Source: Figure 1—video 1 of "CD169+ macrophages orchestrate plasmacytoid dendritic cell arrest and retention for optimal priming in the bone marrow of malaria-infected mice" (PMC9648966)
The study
The authors use two-photon intravital microscopy of the tibial bone marrow (BM) of living, anaesthetised mice, with flow cytometry, to study how CD169+ macrophages and plasmacytoid dendritic cells behave during blood-stage malaria (Plasmodium yoelii YM).

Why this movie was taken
To look at transferred infected red blood cells (RBC) in the marrow. RBC from infected mice were labelled with TAMRA-Red (red) and injected into wild-type mice, filmed 3–5 h later. CD169+ macrophages (green) were labelled by intravenous anti-CD169-FITC 16 h before imaging. The file is a series of clips, each a single z plane; field and magnification differ between clips, and the printed clock may restart. The first frame reads zero and the last about 15 min. Scale bars 25 µm. In the opening clip a dotted white line marks blood flow, and coloured arrowheads are the authors' annotations of RBC, with a key at right. Frame interval is not stated; whether colours are displayed identically in every clip is unsure.

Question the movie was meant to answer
Where are the labelled infected RBC in the marrow, how do they move, and how are they positioned relative to CD169+ macrophages over time?

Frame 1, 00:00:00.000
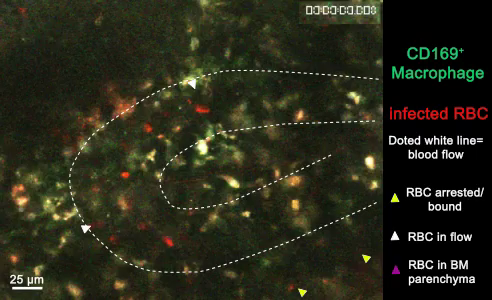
The tibial marrow makes blood cells in a parenchyma threaded by sinusoids: wide, thin-walled vessels with slow flow. CD169+ macrophages sit along and between these vessels. In other work they support erythroblasts, whereas aged red cells are cleared mainly by spleen and liver macrophages (PMC5288342). In *P. yoelii* YM infection, sensing of parasites by CD169+ macrophages primes marrow plasmacytoid dendritic cells to make type I interferon (PMC5085251), so it matters whether parasitised RBC reach them. The experiment asks whether transferred RBC from infected mice merely pass through, stick, or leave the blood, and the authors' key separates RBC in flow, arrested or bound, and in the parenchyma. TAMRA marks donor RBC rather than the parasite itself, so not every labelled cell need be infected.

Three to five hours after transfer, donor RBC are still in the marrow circulation. Several discrete TAMRA-bright cells are scattered through the hairpin-shaped path outlined as flow. Some look elongated, probably from movement during the scan or from deformation. Beyond the outer bend's far side the authors mark two sites as arrested RBC. Beside one lies a compact TAMRA-rich spot about 5 µm across, while the other shows no clear cell; later frames must test both. CD169 label forms patchy clusters around and across the path, so RBC and macrophages are already close, though proximity in one plane does not prove contact. Many bodies are bright in both channels. They could be macrophages holding RBC material, but autofluorescence or overlap would look the same.

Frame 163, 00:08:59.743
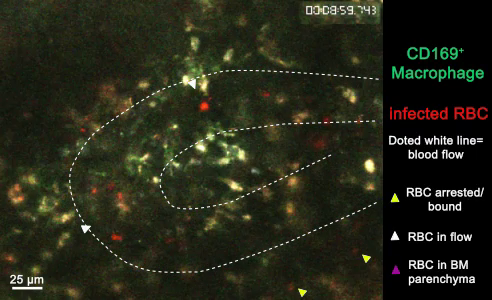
Donor RBC keep circulating through this vessel while the arrest site outside it, where a cell was already visible, still holds its cell. A compact TAMRA-rich spot about 5 µm across stays beside the marked site in every scan for nine minutes, while RBC in the outlined bend are replaced. That contrast supports firm retention there, in a vessel wall or tissue that this plane cannot identify. The second marked site shows only a weak, intermittent signal from about two minutes, so retention there is less certain.

Inside the bend most RBC pass through: singles, pairs and small groups appear and are gone by the next scans, 20 s apart. Just beneath the upper wall, however, one cell holds the same place from 2:40 to 4:00 before the spot empties, so some RBC pause for more than a minute. Transient adhesion or very sluggish flow at the wall could explain this. Thin TAMRA streaks crossing inside the inner bend suggest faster RBC in a neighbouring vessel.

CD169-labelled bodies mostly stay put, as resident phagocytes would, including many of the dual-bright ones. This argues against their being free RBC but does not prove engulfment. Some macrophage outlines change, which focal drift could explain.

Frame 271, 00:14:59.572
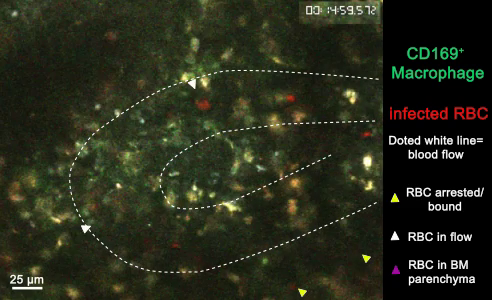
Donor RBC travel through this vessel at very different speeds, and some stop for minutes. Beneath the upper wall, three whole cells are in place by about 10:20: one nearest the wall, about 7 µm wide, keeps nearly the same spot until at least 14:20, and the two beside it creep only a few micrometres before loosening after about 13:40. Around the lower bend, by contrast, clusters are replaced from scan to scan, and curved TAMRA streaks show cells crossing quickly. Because RBC still pass within the same vessel, transient wall adhesion now seems likelier than general stasis, although local sluggish flow or stiffer parasitised cells could contribute. The cell that paused here earlier had gone in between, so the wall is a site of repeated stopping rather than the seat of one permanently fixed cell.

The RBC at the arrested site outside the vessel stays beside its marker until about 12:00, then fades in place and is only faint by the end. CD169+ macrophage outlines change gradually over the whole interval, so slow focal drift is the simplest explanation for this dimming, and for the loss of RBC around the bend in the last minute; neither proves clearance. No uptake is visible.

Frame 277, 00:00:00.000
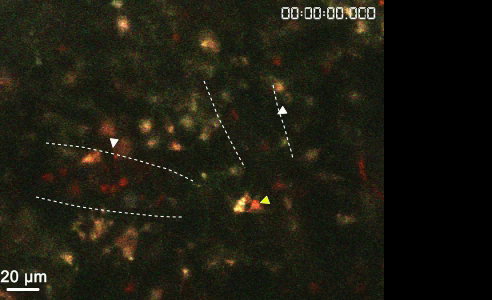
A new marrow field starts here and the clock restarts, so differences from the last clip show no change over time. Donor RBC again occupy the vasculature, here two outlined segments that appear to converge. The wider-looking one carries a loose group of TAMRA-labelled cells, several nearly in file, while the other holds only a few dim ones. A thin TAMRA streak outside both outlines is probably an RBC crossing quickly in an unmarked capillary or sinusoid.

The most informative cell is the one the authors mark as arrested, near where the segments would meet. It abuts a very bright body with signal in both channels, possibly a CD169+ macrophage holding RBC material. If so, this could be an RBC tethered to a phagocyte. However, distinct CD169 label is weak in this field, so autofluorescence remains possible, and one plane shows apposition, not binding or uptake. Arrest would require this RBC to stay while its neighbours in flow are replaced.

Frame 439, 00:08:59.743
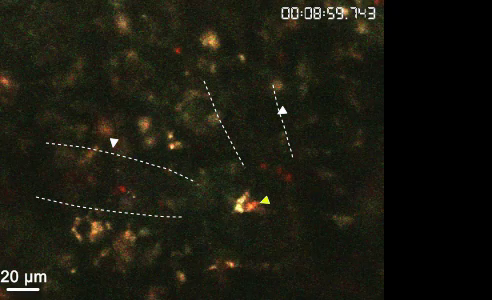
The arrest test now favours retention: the marked donor RBC stays beside its very bright neighbour for nine minutes while RBC in both outlined segments are replaced. In the wider segment, loose groups come, thin out and are succeeded by others. The second segment, nearly empty at first, carries a compact cluster at about six minutes that is gone by 7:20, and three cells in file now lie near its lower end. Donor RBC therefore arrive unevenly, in groups, and both segments remain perfused. About 20 µm from the marked cell, an unmarked RBC holds one spot from about 1:00 to 2:20, with signal recurring there until 4:20, and is gone by five minutes, so stopping here can also be temporary.

Adhesion or capture by a phagocyte probably holds the marked cell. Its TAMRA-rich part looks less compact and more blended with its neighbour now, but it did so at about 2:00, 4:00 and 6:20 as well and became distinct again each time. The whole field shifts focus on the same rhythm, about every 2 min 20 s, so this is the plane moving through the pair and not early uptake. Faint CD169 label beside the bright body only modestly supports a macrophage identity. Other dual-bright bodies largely hold their positions.

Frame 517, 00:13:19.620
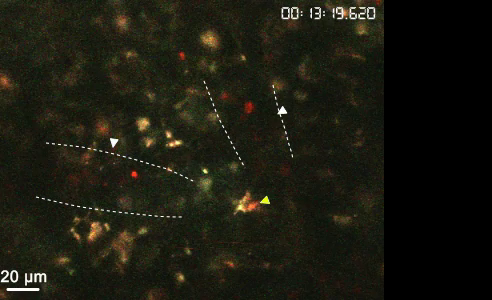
The marked donor RBC is still held at 13:20, so retention now spans more than thirteen minutes while both outlined segments keep carrying new cells. The second segment fills with RBC in loose file at about 9:40 and 11:00, thins between, and holds two at the end. A firm attachment therefore looks likelier than local stasis. The TAMRA-rich part remains distinguishable from its neighbour, with no steady loss of TAMRA signal, so nothing shows uptake. That neighbour looks branched at times, as a macrophage could, but its outline changes in step with the field's repeated focal shift.

A CD169-labelled body, probably another macrophage, becomes clearer where the segments approach each other, without visibly capturing an RBC. In the wider segment, two RBC lie beside a dim, stationary body at 10:20 and are gone by 11:00, so proximity alone does not ensure capture. Outside both outlines, an unmarked TAMRA-labelled cell is present in every scan of this interval and shifts by only a few micrometres. This makes a second retained RBC likelier than a series of passing cells, and it has no obvious CD169+ partner in this plane.

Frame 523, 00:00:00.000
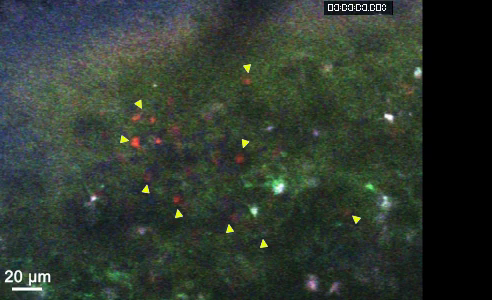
The clock restarts in a third marrow field, so this is a different place rather than a later stage. Donor RBC are now gathered in a loose group, and the authors mark nine sites, apparently as arrested cells, without outlining any flow. If those cells hold still, retention here would be common rather than the single case of the last clip. Several TAMRA-labelled cells are compact and discrete, others are dim, and at least one marked site shows no clear cell yet. Because no vessel wall is visible, the RBC could be held in a sinusoid, lodged in sluggish flow or already in the parenchyma.

The hazy signal beyond the group is probably bone collagen, which would place this field near the endosteum. CD169+ macrophages are clearer here, but most marked RBC lie apart from them, so arrest need not involve macrophage contact in this plane. Bodies bright in all channels are probably autofluorescent, which strengthens the earlier caution about reading dual-bright bodies as macrophages containing RBC.

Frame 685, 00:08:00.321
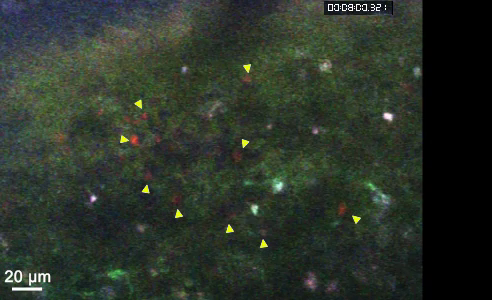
Donor RBC in this field are mostly held in place, so retention here is common rather than a single-cell event. The brightest marked RBC stays within about 2 µm for all eight minutes, and TAMRA signal persists or recurs at seven of the other eight marked sites, though several cells dim. The remaining site never shows a distinct cell. Near the brightest cell, a small group changes arrangement within several micrometres, suggesting loose local movement rather than flow. No streaks or successive trains cross the field, unlike in the perfused segments earlier. The cells could be lodged in stagnant sinusoids or already in the parenchyma; without a vessel marker this movie cannot separate the two.

One marked RBC, faint at first, is clear by about 1:30 and then creeps only 3–4 µm. The process of a nearby branched CD169+ macrophage becomes more distinct at about the same time, so a focal shift probably revealed both. That RBC remains apart from the macrophage, and no uptake is visible. From about 7:06 a small body bright in all channels moves roughly 12 µm in 36 s among these stationary cells, far too fast for a resident macrophage; it is probably a motile or slowly carried leukocyte.

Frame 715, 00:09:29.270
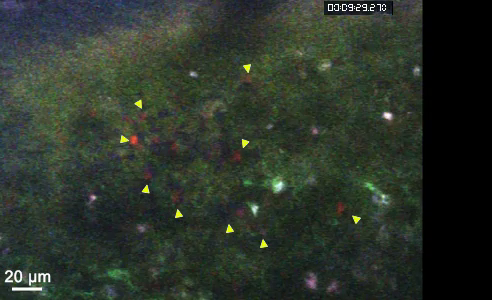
Donor RBC remain held while a nearby cell moves freely, so the marrow here is not simply immobile. The brightest marked RBC keeps its site, as does a dimmer unmarked one about 15 µm away; the RBC apart from the branched CD169+ macrophage shifts only about 3 µm, and the macrophages barely change. Meanwhile, the small body bright in all channels moves about 9 µm past the group, pauses from about 8:36 to 8:54, then reverses and covers about 15 µm by 9:29. Stable neighbours argue against tissue drift, and the pause and reversal do not look like steady blood flow. Its return run, about 25 µm/min, is much faster than neutrophils resident in tibial marrow, which elsewhere moved at about 1.5 µm/min at rest and up to 5 µm/min when mobilised (PMC7683517). It may be a leukocyte crawling or drifting inside a vessel with little net flow, and its autofluorescence does not identify its type.

Retention is still loose for some RBC. At one marked site, a weak TAMRA signal shifts about 5 µm by 8:18 and slightly more by 9:29, toward a bright body with possible CD169 label. That could be slow displacement or replacement by another RBC; contact or uptake is not evident.

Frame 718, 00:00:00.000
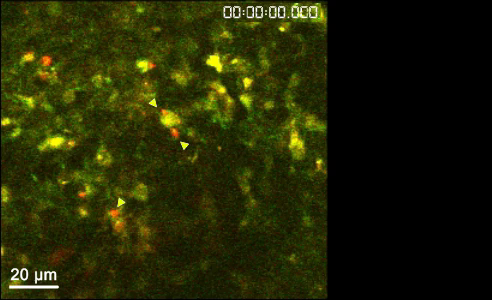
The clock restarts in a fourth marrow field, so its contrast with the last clip is not a change over time. Here donor RBC lie much closer to macrophage-like bodies. Two of the three arrowheads mark TAMRA-rich spots on opposite sides of one body about 8 µm across, and the third marks a spot touching another TAMRA-bearing body. Similar unmarked pairings occur elsewhere, so contact with phagocytes may be common here.

Several spots, especially the upper one of the flanking pair, are only about 2–4 µm across, smaller than a whole mouse RBC. They could be RBC cut at their edge by the focal plane, or fragments being processed by a macrophage. Most bodies are bright in both channels with little pure CD169 label, and no third channel is evident to help identify autofluorescence, so their identity is less secure than in the last field. Lasting attachment would require the RBC and bodies to stay, or move, together.

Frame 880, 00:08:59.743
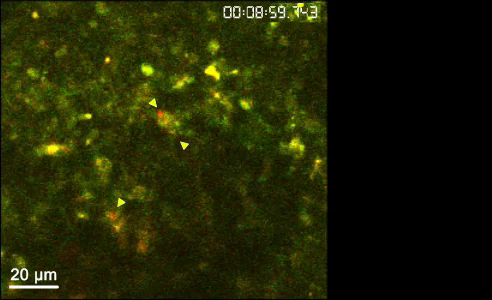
Donor RBC at the marked sites stay with their macrophage-like partners, while some other contacts here are brief. The upper TAMRA-rich spot remains on the same edge of the central body for nine minutes, and both shift together by only about 1–2 µm. That meets the test set earlier and favours attachment, though slight tissue drift could carry both. Its partner on the opposite side fades at about 2:20, 4:20, 7:00 and 9:00 and returns to the same edge in between. The whole field changes on this rhythm, about every 2 min 20 s, so repeated focal shift explains it better than digestion or release. A CD169-labelled process extends from the central body when it is in best focus, which strengthens its identity as a macrophage. The third marked spot keeps its place, and its blending with its neighbour varies with the same shifts, so it shows no uptake.

Unmarked RBC behave in both ways. One TAMRA spot touching a bright body is gone by 0:40 while that body stays, so contact alone does not ensure retention. Another, beside a different bright body, keeps its position within about 2 µm for the whole interval, as stably as the marked cells. The upper marked spot stays at the rim, so binding is better supported than engulfment.

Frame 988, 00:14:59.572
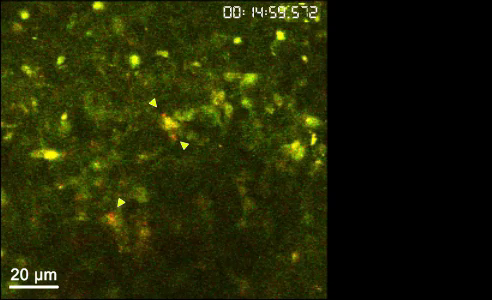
Donor RBC remain attached to their macrophage-like partner for the full fifteen minutes, on opposite sides of it. The upper TAMRA-rich spot keeps its rim position. The opposite spot is distinct at about 10:00, weak or absent through most of 11:20–14:20, and distinct again at the end, always at the same edge. This return argues against release. Each reappearance has been dimmer than those of the first minutes while the upper spot stays bright, which fits slow focal drift added to the repeated focal shift, although gradual loss of TAMRA from that cell is not excluded. The central body and its CD169-labelled process are sharpest when the lower spot is, so the two RBC probably sit at slightly different depths.

The third marked spot still keeps its place. The unmarked spot held nearby fades after about 11:00 and is not clearly lost. Meanwhile, a small dual-bright body lingers until 12:40 and then moves about 10 µm away from the central pair in some two minutes, and a rounder one shifts roughly 6 µm, mostly after 12:00. They are probably crawling leukocytes, showing that retention is selective rather than general immobility. Stable attachment is supported, engulfment still is not, and the partner is probably, but not certainly, a CD169+ macrophage.

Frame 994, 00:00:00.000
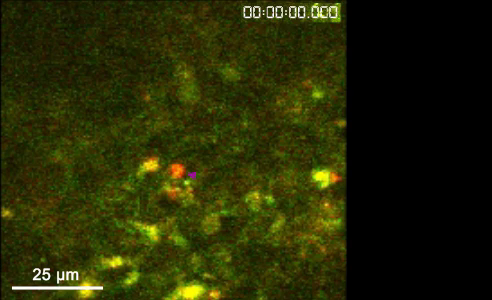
The clock restarts in a fifth marrow field at higher magnification, so this is a new place and says nothing about what the attached RBC of the last clip did next. Here the authors single out one donor RBC, a compact, rounded TAMRA-rich cell about 4 µm across. That is somewhat small for a mouse RBC but fits one cut off-centre or seen at a tilt. Its arrowhead is the kind their key assigns to RBC in the marrow parenchyma, so they read this cell as having left the blood. No vessel wall is visible here, so the frame itself cannot confirm that. In other work, *P. berghei* gametocyte-infected RBC crossed the marrow endothelium, and some moved within the parenchyma (PMC5966192), so such a position is plausible for parasitised cells.

The RBC lies free of the dual-bright body about 7 µm away and close to, but distinct from, a dimmer mixed cluster that also carries TAMRA. Elsewhere, an unmarked TAMRA-rich spot abuts a very bright body, resembling the earlier pairings. CD169-only label is weak, so macrophage identity is again uncertain. If the marked RBC shifts slowly while its neighbours stay, it is moving locally; if it vanishes abruptly, flow or focal change is likelier.

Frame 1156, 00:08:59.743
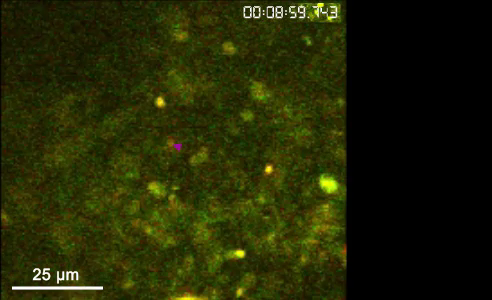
The marked donor RBC wanders locally here, neither held like the attached cells of the last clip nor swept away. It moves about 5 µm by 1:20 and about 7 µm by 2:20, is faint until 3:40, reappears at nearly the same place, then turns sideways and from about 6:00 stays mostly within a few micrometres, roughly 8 µm from its start. The very bright body near the field's edge drifts only 2–3 µm, so tissue drift cannot explain this path. Steps of several micrometres per minute and a turn do not fit blood flow, and support, without proving, the authors' parenchymal reading.

RBC have no motility of their own, so jostling by neighbours or carriage by an unlabelled cell is possible. In *P. berghei*, mature gametocyte-infected RBC moved through marrow parenchyma at 0.01–1 µm/s while uninfected and asexual-stage RBC were static (PMC5966192). This cell's roughly 0.05 µm/s falls in that range, but its parasite stage is unknown. Dual-bright bodies move close by: one creeps about 9 µm, and another passes the RBC's site at about 3:00 and is roughly 11 µm beyond it 40 s later, so jostling is a real possibility.

The RBC fades and returns with the field's repeated focal shift, and is still visible at about 6:40, 8:00 and 9:00. The unmarked TAMRA spot abutting the bright body is gone by 1:20, so that pairing was not visibly durable.

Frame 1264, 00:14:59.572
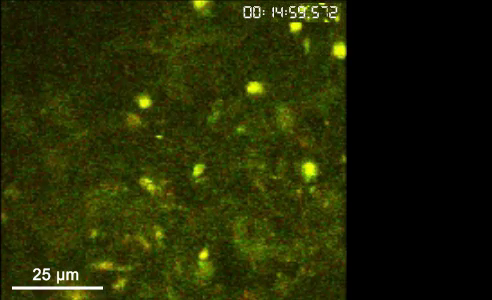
The marked donor RBC cannot be shown to have been captured: it is last distinct at 9:20 and does not reappear at its site, and the authors stop marking it after about 13:00. A TAMRA-rich spot shows about 7 µm away at 11:40, faint in the scans on either side. It could be the same RBC displaced or a second one, so the wandering track should not be extended across this gap. The small body near the site from 12:00 to 13:00 is not a good candidate: it is bright in both channels and can be followed from about 11 µm away at 11:00, so it is probably a leukocyte arriving. It then lingers within about 3 µm of that position until 14:00. No macrophage is seen taking the RBC in.

Other dual-bright cells are also mobile. The lower one moves about 10 µm in six minutes, mostly before 12:00, while the large one near the edge changes outline and shifts about 6 µm, mostly after 12:00. Their different directions and timing suggest crawling leukocytes rather than tissue drift or resident macrophages. Such traffic could jostle loose RBC, though no push is visible. Several other dual-bright bodies dim at 14:00 and brighten together at the end, suggesting focal shift rather than arrival.

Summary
Bone marrow sinusoids carry red cells past resident CD169+ macrophages, which in other work support erythroblasts and, in *P. yoelii* infection, prime interferon production by plasmacytoid dendritic cells (PMC5085251). Five separate fields, 3–5 h after transfer, show donor RBC behaving in several ways. In the first (0–15 min), TAMRA-labelled RBC passed through an outlined vessel and were replaced from scan to scan, some stopped beneath its upper wall for one to four minutes, and one stayed beside a marked arrest site outside it until about 12:00. In the second (0–13:20), one RBC stayed beside a bright, macrophage-like body while RBC in both outlined segments turned over. In the third (0–9:29), RBC were held at eight of nine marked sites, mostly apart from visible CD169+ macrophages. In the fourth (0–15:00), TAMRA-rich spots stayed on opposite edges of one macrophage-like body with a CD169-labelled process, one fading and returning with focus. In the fifth, an RBC the authors mark as parenchymal wandered about 8 µm by 6:00, stayed nearby until last clear at 9:20, and has an unknown fate. Small leukocyte-like cells moved through the last three fields. No engulfment was shown.

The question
The movie answers this partly. It clearly shows donor RBC circulating in marrow vessels and others retained while neighbours in flow are replaced (first clip, to about 12:00; second clip, 0–13:20). Retention at several sites is well supported in the third clip (0–9:29), and lasting apposition to macrophage-like bodies in the fourth (0–15:00). Slow local wandering in the fifth (0–9:20) fits the authors' parenchymal label, but without a vessel-wall marker the movie cannot establish it. Macrophage contact is neither visible for many retained RBC in these planes nor sufficient for retention. Partner identity is uncertain because many bodies are bright in both channels; a film from the same study without labelled RBC also shows bodies bright in both of its channels, so such signal need not mean ingested RBC. The plane shifts repeatedly, about every 2 min 20 s in most clips, so brief losses or blending are not events. TAMRA does not prove infection, no uninfected RBC are shown for comparison, and single planes cannot show uptake.

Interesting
1. RBC stopped beneath one vessel wall for minutes while others streaked past (first clip, 2:40–4:00 and 10:20–14:20). This could mean adhesion by parasitised cells, stiffness or locally sluggish flow. Confidence is high for stopping, low for cause. Fast line scans with a plasma dye and a parasite reporter, comparing infected with uninfected RBC, would separate these.

2. Many RBC were retained without visible macrophage contact (third clip), and one wandered at about 0.05 µm/s (fifth clip). Endothelial adhesion, lodging in stagnant sinusoids or escape into parenchyma could explain retention; in *P. berghei*, mature gametocyte-infected RBC, but not asexual-stage ones, moved in marrow parenchyma at 0.01–1 µm/s (PMC5966192). Confidence is fairly high for retention and wandering, low for mechanism. Volumetric imaging with a vessel label and stage-specific parasite reporters, with and without CD169+ cell depletion, would test this.

3. Small multichannel-bright bodies moved among held RBC, one reversing after a pause at about 25 µm/min (third clip, 8:54–9:29). That is faster than neutrophils in tibial marrow (PMC7683517), so it may be a leukocyte inside a vessel. Such cells might jostle loose RBC. Confidence is high for movement, low for identity and pushing. Imaging Ly6G- or monocyte-reporter mice with a vessel dye, and tracking RBC displacement after encounters, would test both.

